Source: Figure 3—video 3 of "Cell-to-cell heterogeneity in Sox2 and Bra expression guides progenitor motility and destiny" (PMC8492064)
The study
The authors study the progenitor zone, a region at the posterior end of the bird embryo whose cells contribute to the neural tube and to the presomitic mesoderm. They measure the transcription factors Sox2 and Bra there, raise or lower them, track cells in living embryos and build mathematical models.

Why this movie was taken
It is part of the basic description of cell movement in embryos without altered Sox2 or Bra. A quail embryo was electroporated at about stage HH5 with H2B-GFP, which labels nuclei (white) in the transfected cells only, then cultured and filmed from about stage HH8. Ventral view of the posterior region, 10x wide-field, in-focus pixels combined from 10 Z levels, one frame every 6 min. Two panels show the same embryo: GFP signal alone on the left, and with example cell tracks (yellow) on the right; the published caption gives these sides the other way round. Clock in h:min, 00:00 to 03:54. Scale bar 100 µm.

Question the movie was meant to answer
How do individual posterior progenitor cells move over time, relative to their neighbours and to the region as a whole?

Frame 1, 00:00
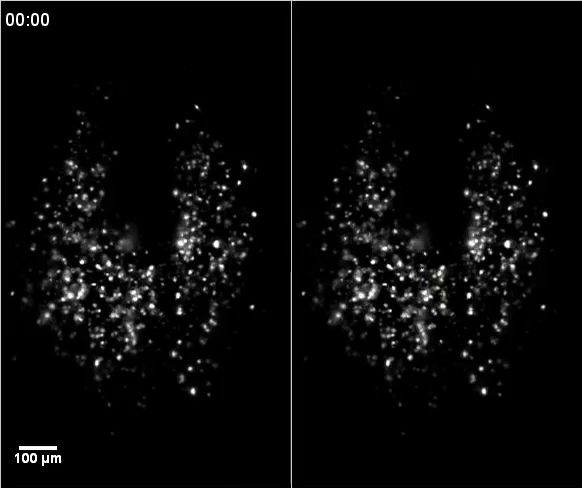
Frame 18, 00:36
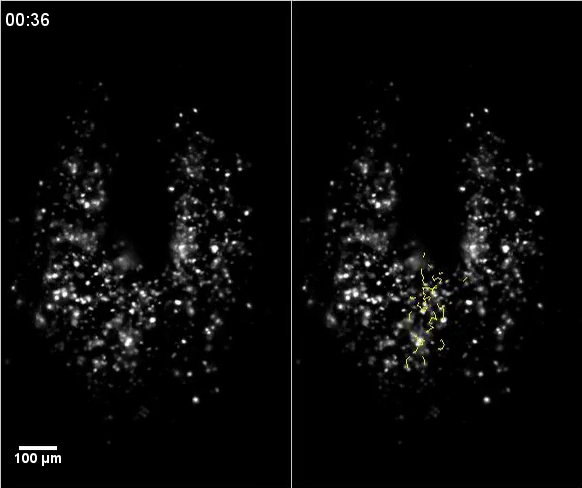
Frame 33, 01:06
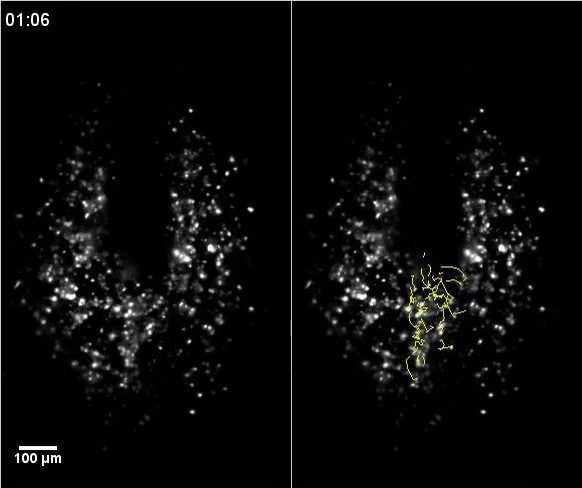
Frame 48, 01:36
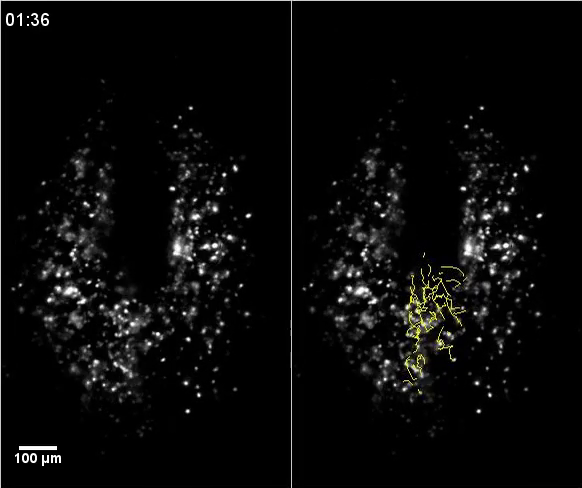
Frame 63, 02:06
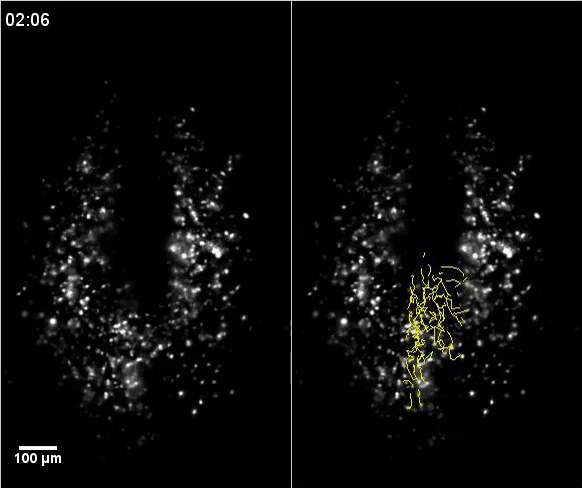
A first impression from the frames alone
The zone leaves almost no visible labelled cells in the axial strip as it moves on. The frames show the zone moving tailward by roughly 220 µm and the strip lengthening behind it. The newly formed strip stays dark, and labelled cells appear only along its sides. The zone is known to supply the neural tube as well as presomitic mesoderm, so labelled cells might be expected to stay near the midline. Possible inferences are that the strip is mainly notochord from an untransfected node source, that neural descendants lie dorsal to the combined focal planes, that the inner flank edges are themselves neural plate, or that the labelled cells mostly stay in the zone or move sideways in this period.

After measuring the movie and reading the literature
Body midline stays unlabelled as progenitor zone retreats
In one quail embryo, the midline strip left behind by the retreating growth zone shows almost no sharp labelled nuclei; the likeliest but untested reason is that much of the midline comes from cells that were never labelled, with some labelled cells out of focus.

No section, raw focal plane or marker exists for this embryo, so the cause of the dark strip could not be tested. What can be tested is whether the strip is there.

It is. On fixed columns near the bright-field midline, chosen without regard to GFP, a 60 µm band ahead of the zone holds at most two sharp nuclei in 40 of 40 time points at three positions; the zone always holds 14 or more. A filter for blurred objects also finds two or fewer in 40 of 40. Meanwhile the zone moves about 170-175 µm, less than the reader's 220 µm, and the flanks converge by about 50 µm each. Drift, bleaching and repeated frames do not account for this.

Some measurements narrow the claim. A more leftward column with a lower threshold passes in only 27 of 40. Bright field of the same embryo, recovered from the control panel of Figure 4 video 1 (correlation 0.68-0.89), shows that axial tissue nearest the zone is not empty: 8-15 nuclei in each of four times, mostly left of the midline and partly blurred, at a third to a half of the zone's density. The display is clipped to black. So the empty part is the midline and right side, not the whole axis.

It is not general. Of three independent unaltered embryos, two have a dark strip and one, Figure 3 video 2, has a labelled axis; Figure 3A also has nuclei there.

The likeliest cause, inferred, is mosaic labelling of a region whose midline has another source. The node lays down notochord and floor plate, and epiblast beside it gives lateral neural plate, whereas the plasmid was aimed at anterior streak and epiblast. One control section shows unlabelled notochord between labelled neural walls and paraxial mesoderm. That same section also counts against a simple story: its neural walls are labelled, and its notochord is narrower than the strip. Part of the neural plate here must be unlabelled or out of focus, and focus remains a serious rival. The idea that zone cells make no neural tissue in this window conflicts with labelled neural tissue elsewhere in the paper and is unlikely.

The reader's observation stands with a smaller advance and a narrower region. Its list of inferences is partly supported: node source and dorsal focus remain, neural flanks are weak. The source paper displays the pattern in Figure 4A and the sections; the passages read do not discuss it. Known midline origin covers most of it, so interest is low.

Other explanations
1) Neural descendants are there but dorsal, blurred or below the clipped black level (about 30% as main cause; probably contributes). For: ventral wide-field, 10 Z merged with Stack Focuser, black clipped to 0; blurred label left of midline next to the zone; NT holds the largest share of control label at 20 h in Fig. 2. Against: the wide blob filter finds <=2 objects in 40 of 40 times in the strip; in unclipped Fig. 3 video 1 the strip is at background, 24-28 versus about 25-30 outside. Neither excludes deep faint cells.
2) Inner flank edges are the neural plate (about 5%). For: labelled neural walls in A''. Against: right inner flank label lies at or outside the right edge of the opaque band.
3) Zone cells make no neural tissue in this window (about 5%). For: the counts above. Against: labelled axis in Fig. 3 video 2 and Fig. 3A, 128 NT trajectories, bipotent clones in chick; stages differ, so this is not a direct refutation.
4) Drift, bleaching, repeated frames: excluded.

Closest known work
Nearest: PMC8812687 (opened, passages). Same: node lays down notochord and floor plate; epiblast beside HH4+/5 node gives lateral neural plate, so midline need not come from labelled streak. Differs: chick grafts, not mosaic live imaging.
PMC8260230 (opened, passages): HH5 anterior-streak cells give neural tube and paraxial mesoderm; node gives notochord. Same stage and target; differs in clonal readout and later stages.
PMC8492064 (source, opened): Fig. 2 supp. 4 sections show the unlabelled notochord.
PMC5791209 (search opening only): chick floor plate morphogenesis, background.
Left as new: only a count over time, in one embryo, of how empty the strip stays; no new mechanism.

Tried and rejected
Drift, bleaching, repeated frames. Circularity (strip chosen by darkness): removed with fixed columns, result held. Detector threshold and blur: lower threshold keeps 37-40 of 40 at the three midline columns, but only 27 of 40 at the left column. Opacity alone: equally dark zone tissue shows 2-4 times more nuclei. Notochord alone: too narrow. First registration of Fig. 4 video 1 returned nothing, rerun. Literature searches 27-29, 35, 36 gave no closer movie. Not done: single-cell tracking from zone to flank.

